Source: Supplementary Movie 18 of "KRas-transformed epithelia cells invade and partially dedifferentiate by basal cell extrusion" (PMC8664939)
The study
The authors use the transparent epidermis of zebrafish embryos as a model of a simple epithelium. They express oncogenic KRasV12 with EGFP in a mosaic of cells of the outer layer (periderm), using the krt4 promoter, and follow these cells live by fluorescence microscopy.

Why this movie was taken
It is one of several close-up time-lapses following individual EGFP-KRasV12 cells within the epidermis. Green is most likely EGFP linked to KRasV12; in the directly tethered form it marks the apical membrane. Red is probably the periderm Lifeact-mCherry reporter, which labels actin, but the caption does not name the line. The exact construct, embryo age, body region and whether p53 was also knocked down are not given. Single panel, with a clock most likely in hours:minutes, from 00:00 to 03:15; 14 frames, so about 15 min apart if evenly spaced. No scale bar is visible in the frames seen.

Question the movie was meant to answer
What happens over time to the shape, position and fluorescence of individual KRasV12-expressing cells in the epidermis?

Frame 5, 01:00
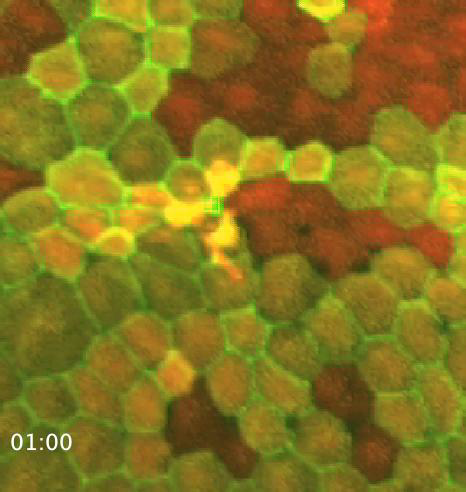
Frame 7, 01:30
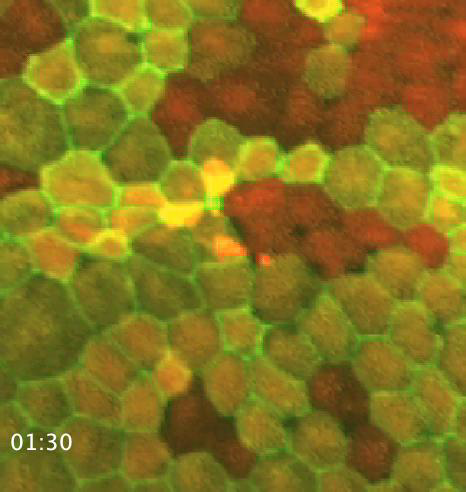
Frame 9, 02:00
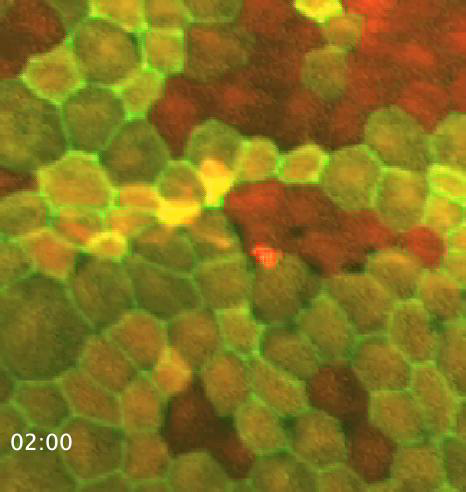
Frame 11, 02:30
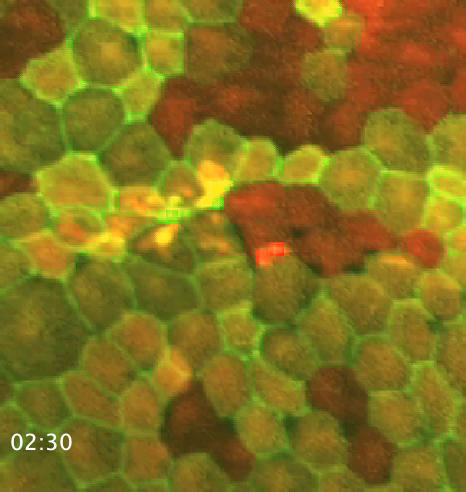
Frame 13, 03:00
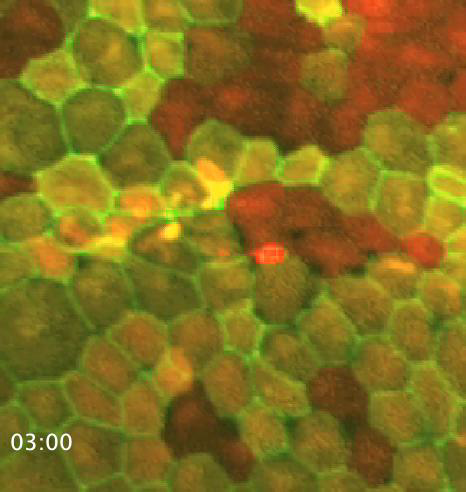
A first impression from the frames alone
Both lost cells, and the remaining bright cell before any loss, sort their labels along the same axis: EGFP at the junction end, second reporter away from it. Seen: at 01:00 the first cell appears as an EGFP-rich patch at the break, a body with both labels, and a tail dominated by the probable Lifeact signal. At 02:15-02:30 the second cell leaves an EGFP-rich patch and a body carrying both labels. The third cell, still in place, goes from evenly saturated to EGFP-rich at its tapered end and EGFP-poor at its blunt end by 03:15. Knowledge: directly tethered EGFP-KRasV12 marks apical membrane. Inference: the third cell may be tilting or sliding out from under a shrinking apical surface, so label separation would be a preparatory stage lasting an hour or more, and could predict the next exit. Clipping near saturation and inherited membrane from the first cell are alternatives.

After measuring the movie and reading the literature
Green membrane and red cell body separate slowly
In fish skin carrying a cancer gene, one cell that stayed in place through a three-hour film gradually lost green membrane signal from one end while that end stayed red, but this did not tell us which cell would leave next.

Two bright KRasV12 skin cells leave this epidermis and a third stays. The captions identify red as NTR-mCherry, not Lifeact; the authors call it cytoplasmic and place EGFP-dt-KRasV12 on the apical membrane. Green parting from red is therefore apical membrane parting from cell body.

In 2 of 2 lost cells a green patch stays at the junction and a two-coloured body moves off. This is the paper's own result: the apex is pinched off and the cell leaves red. Compression exaggerates the patches' colour.

The third cell is the possible addition, and the evidence is mixed. By green/red ratio it does not stand out: 14 of 40 control cells end with as steep a gradient, and an earlier test with fixed masks put it below the control median. Red is clipped in this cell, which blunts any ratio. In green alone, its relative gradient rises from 0.18 to 0.39; 1 of 40 controls ends as steep, 2 rise as much, and none combines that rise with so steady a trend, a joint criterion chosen afterwards. The EGFP-poor share of its core rises from 0.14 to 0.54. Yet the cell was already uneven at 00:15, so the reader's 'evenly saturated' start is wrong, and membrane left by the first cell may add to the green tip.

The idea that offset predicts exit is not supported. A visible offset preceded exit in 2 of 3 followed leaving cells: the first cell here, without a rise, and one in Movie 17 for three frames before it broke up. The second cell showed almost none and no rise (0.08 to 0.04). The cell with the clearest rise never left. A red lobe beside a green host in Movie 17 lasted the whole 3 h 15, although it may be a separate cell.

Seen: one end of one cell loses EGFP while staying red. Untested: whether it tilts, slides beneath its neighbour, or constricts its apex, since there is no depth information or junction marker, and its fate is unknown. Gradual apical shrinkage with lasting apical contact is known in zebrafish forerunner cells, and apicobasal splitting in vSrc cells. I found no report of a lingering state in KRasV12 periderm in the source text, the figures viewed, or five searches. This is a modest, single-cell extension of a published process.

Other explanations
1. Membrane inherited from cell 1 adds to the green tip (about 50% as contributor). For: patch appears at frame 5 and abuts the tip. Against as sole cause: the gradient is present above the remnant and the far end keeps losing EGFP.
2. Clipping or compression (about 15% as sole cause). For: red clipped, green near its ceiling at the tip, G/R not exceptional. Against: green alone shows the rise in an eroded core, and clipping would flatten rather than create a green gradient.
3. Bleaching or focus drift (about 5%). For: background green falls about 6%. Against: gradient is normalised within each cell; control median rise 0.005.
4. The red lobe is another cell or fragment under cell 3 (about 15%). Not excluded without depth; it is continuous with cell 3.
5. Stable crowded or tilted shape, not a step to exit (about 45%, compatible with the observation). For: low-EGFP fraction levels off from frame 12; no exit; persistent lobe in Movie 17.
6. Ordinary variation among surface cells (about 15%). For: 5 of 40 controls change as much by vector. Against: 0 of 40 match rise plus trend.

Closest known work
Nearest: PMC8664939 (source, opened): apical EGFP parts from the red body at exit. Left as new: one cell in which the separation grows over hours without exit.
PMC8460252 (opened, passages): zebrafish forerunner cells shrink their apical area gradually and keep long-lasting apical attachments; same slow geometry, but normal embryonic cells and junction markers.
PMC6224566 (opened, passages): vSrc cells split apicobasally by a constricting ring; the nucleus goes with the larger apical part and the event is mitosis-linked.
PMC9618776 (opened, passages): KRasV12 follow-up that describes apical pinching as sudden; passages read do not cover a pre-exit offset.
PMC5653239, PMC5945229 (not opened, abstracts only): neurons shrink or shed apical surface when delaminating.

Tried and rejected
Whole-cell green-red centroid offset: from frame 5 it includes cell 1's remnant. Unnormalised low-EGFP fraction (0.31 to 0.63): replaced by bleach-normalised core values. Fixed-mask G/R gradient against 52 controls: negative for cell 3, reported; masks do not follow the cells, so repeated with per-frame segmentation, where green alone is positive and G/R mostly not. Four hand-placed control boxes showed G/R steady or rising while the blunt end fell 0.87 to 0.71; now secondary to the 40-cell test. Green-bright width: contaminated by the remnant. Frame 1: different colour scaling. Movies 1 and 3: single colour.

